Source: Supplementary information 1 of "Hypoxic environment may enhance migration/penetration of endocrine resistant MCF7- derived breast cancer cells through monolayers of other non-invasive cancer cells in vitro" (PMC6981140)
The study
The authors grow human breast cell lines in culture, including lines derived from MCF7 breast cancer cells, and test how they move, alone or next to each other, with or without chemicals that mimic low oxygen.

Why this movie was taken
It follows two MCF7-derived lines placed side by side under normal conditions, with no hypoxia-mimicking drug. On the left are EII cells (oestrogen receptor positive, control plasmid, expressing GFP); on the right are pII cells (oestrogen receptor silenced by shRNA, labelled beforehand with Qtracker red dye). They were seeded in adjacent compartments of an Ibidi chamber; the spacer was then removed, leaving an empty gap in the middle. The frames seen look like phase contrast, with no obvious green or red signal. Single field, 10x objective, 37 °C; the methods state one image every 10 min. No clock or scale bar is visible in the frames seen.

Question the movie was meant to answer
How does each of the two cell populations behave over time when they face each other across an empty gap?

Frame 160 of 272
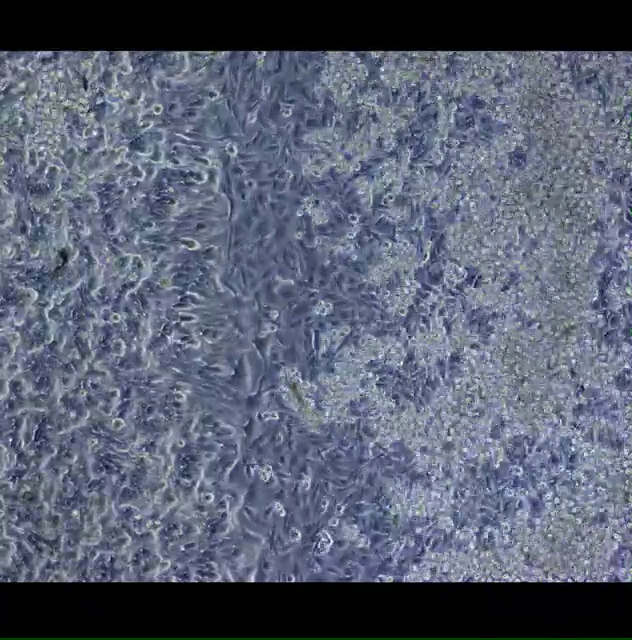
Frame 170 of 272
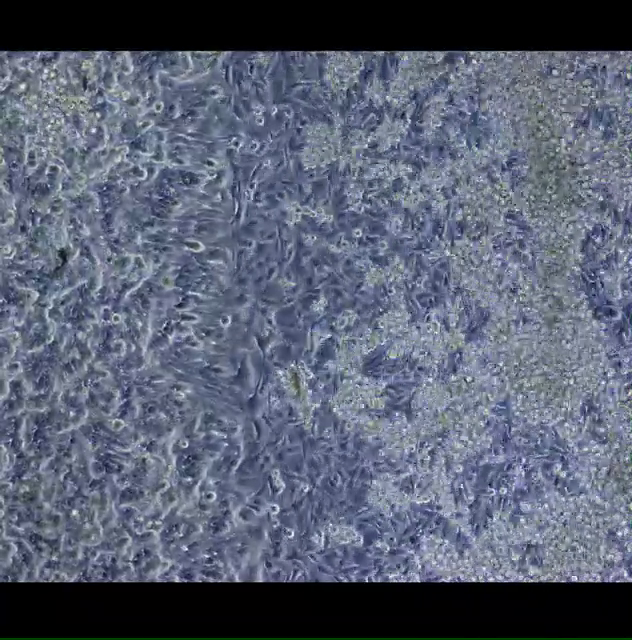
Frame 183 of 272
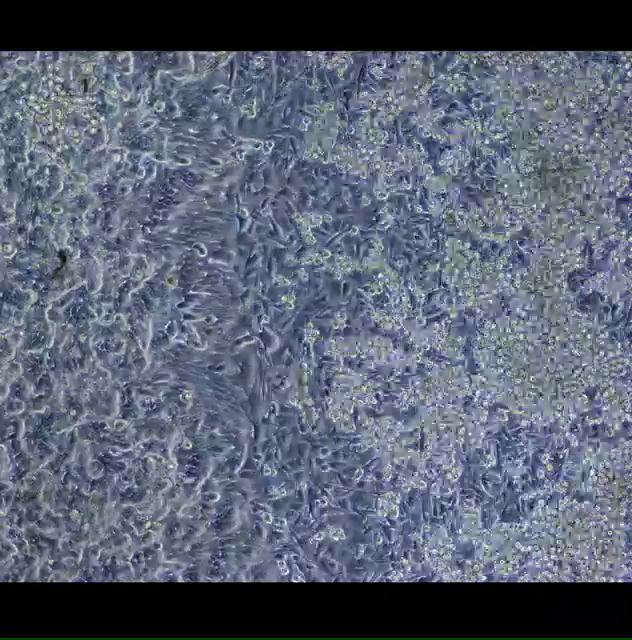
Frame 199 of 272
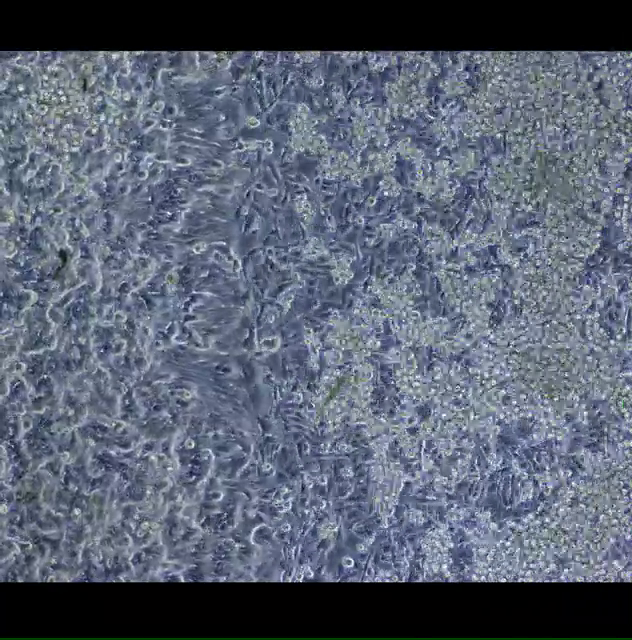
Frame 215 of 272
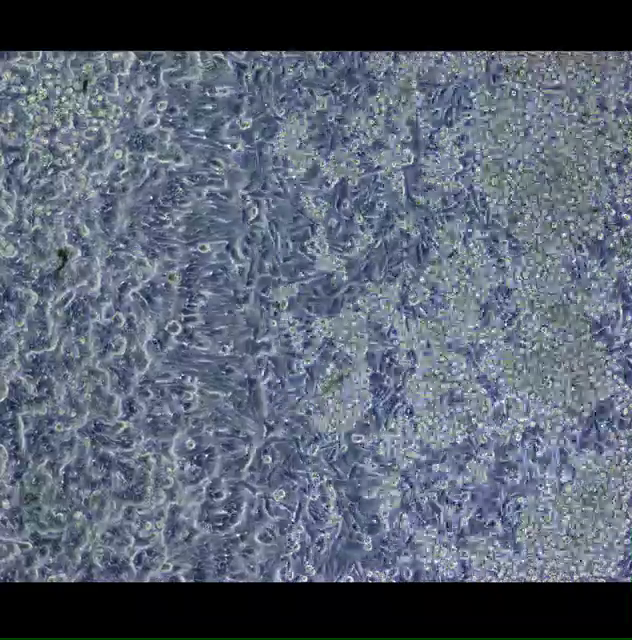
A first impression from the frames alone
The slow EII sheet displaces the invasive pII cells after contact. Seen: the EII margin does not stop when pII cells fill the space in front of it. It keeps its pace at first, then slows to about half and nearly stops. Over that time the border shifts toward the pII side by about a tenth of the original gap, and the spread pII cells next to it stop and later drift slightly back. The faster, individually moving line would be expected to gain ground, yet after closure it is the one that yields. Inference: a junction-coupled sheet may sustain a directed force that loosely coupled spindles cannot resist, or pII cells may retreat on contact. Continued spreading of EII cells or EII growth pressure are alternatives.

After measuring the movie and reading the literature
Slow cell sheet gains ground after contact
In one film of two breast cancer cell populations meeting in a dish, the slow, tightly joined sheet kept creeping forward for roughly 15 hours or more after the gap filled, while the faster loose cells beside it stopped and later drifted slightly back.

First, what cannot be tested: the paper has one movie, with no EII-alone, EII-EII or pII-pII control, no usable fluorescence and no force or density record. What follows describes one border in one film and establishes no cause. The one causal test available, whether slowing follows local contact, came out negative, though weak.

Two MCF7-derived lines face each other across a gap: a cohesive oestrogen-receptor-positive sheet (EII) and loose, receptor-silenced spindle cells (pII). The first reader claimed that after they meet, the slow sheet keeps going and the fast cells yield.

The motion is real. Before contact the EII margin crept 33 px across a 200-px gap, although the paper says EII did not move. No empty space is left by frame 151. Sheet material 30 px behind the margin then moved a further 22 px, in 22 of 22 checked tracks; material 140 px deep did not. My label-free border, the limit of coherent motion, moved to the pII side in 30 of 31 rows, median 24 px; other settings give 23-31 of 31 rows and 18-34 px. Speed held near 0.29 px/frame to about frame 170, then fell to 0.2 and 0.06. Drift does not explain it.

The yielding is weaker. pII cells 20-50 px from the border went from -0.74 px/frame to zero, then to about +0.1. After frame 211 the mean was rightward in 14 of 16 row bands at 20-35 px, but only 8 of 16 at 50-90 px, and individual tracks are mixed (308 right, 162 left). Summed since closure, the pII strip moved about 0 px while the sheet gained about 22. Much of the gain must therefore be filling, crowding or overlap. The strip does become brighter, as crowding would make it, but so does the whole film.

The best reading is a crowded sheet still spreading its outer band against neighbours that have lost forward drive. Pressure, junctional force and contact retreat remain inferences.

The source does not report border motion after closure. Fig. 7C gives stills only; Fig. 8 counts about ten pII cells inside EII days later, which speaks against simple yielding at single-cell level. The phenomenon is known: PMC9276766 shows slow MCF7 monolayers displacing faster MCF10A, with border cells reversing, and MCF10A displacing MDA-MB-231. Only this cell pair is new, unreplicated. Its main use is to correct the statement that EII cells stay still.

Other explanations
1) The sheet fills loose space between sparse spindles, or slides over or under them, without really displacing them (about 30% as the main account; probably contributes). For: about 0 net pII displacement against +22 px for the sheet; pII still moving toward the sheet in frames 151-180 while the sheet advances. Against: rightward pII mean in 14 of 16 nearest row bands after frame 211.
2) Active junction-coupled force beating loose spindles (first reader's inference): possible, untested. Coherent motion is seen; force and junctions are not.
3) EII growth pressure: not excluded; as a whole-sheet push it is opposed by zero motion 140 px inside.
4) Drift or compression artefact (under 3%): checks.
5) Apparent border is not the GFP border (about 10%, overlaps with 1): the sheet edge was followed as material from before contact, but hidden pII cells under or in the sheet cannot be seen, and the authors say they could not tell the lines apart in this film. Tracks assigned to pII at 20-35 px could include some sheet material, which would inflate the backward drift.

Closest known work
Nearest: PMC9276766 (opened; Nat Commun 2022). Same: MCF7 monolayers that expand about 6 times more slowly displaced faster MCF10A (n = 11 collisions), whose border cells reversed within 8 h; cohesive MCF10A displaced and crawled underneath metastatic MDA-MB-231 (n = 12); 'a higher expansion speed does not imply the ability to displace'; homotypic border motion lasted 15-20 h then stopped. Differs: an ER-silenced line against its ER-positive sister was not tested; theirs had matched size and density, fluorescent borders and replicates. Left as new: only this cell pair, in one film.
PMC7757824 (opened): models of colliding monolayers, citing Ras and wild-type assays where one sheet displaces the other, the direction depending on cell line.
PMC4831833 (abstract only): MCF7 monolayer edge speed, no collision.
PMC3119661 (abstract only): pII origin and EMT-like state.

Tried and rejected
Drift, duplicate frames and keyframe jumps as the cause. Border threshold as the cause: direction holds in all 12 settings, but the size varies from 18 to 34 px. Local contact as trigger of slowing: not supported, weak test. Whole-sheet translation: rejected. Bodily pushing of the pII strip as the main account: not supported, net pII displacement about 0. General pII retreat: rejected beyond 50 px, 8 of 16 row bands. A first tracking script failed after giving margin positions and was redone. Large-window PIV is unusable in pII; small-template tracking reads about -0.72 to -0.80 px/frame before closure, with 0 of 16 bands rightward, so it does detect real pII motion. The crowding measure is confounded by rising image brightness. Literature searches for this pair found none.

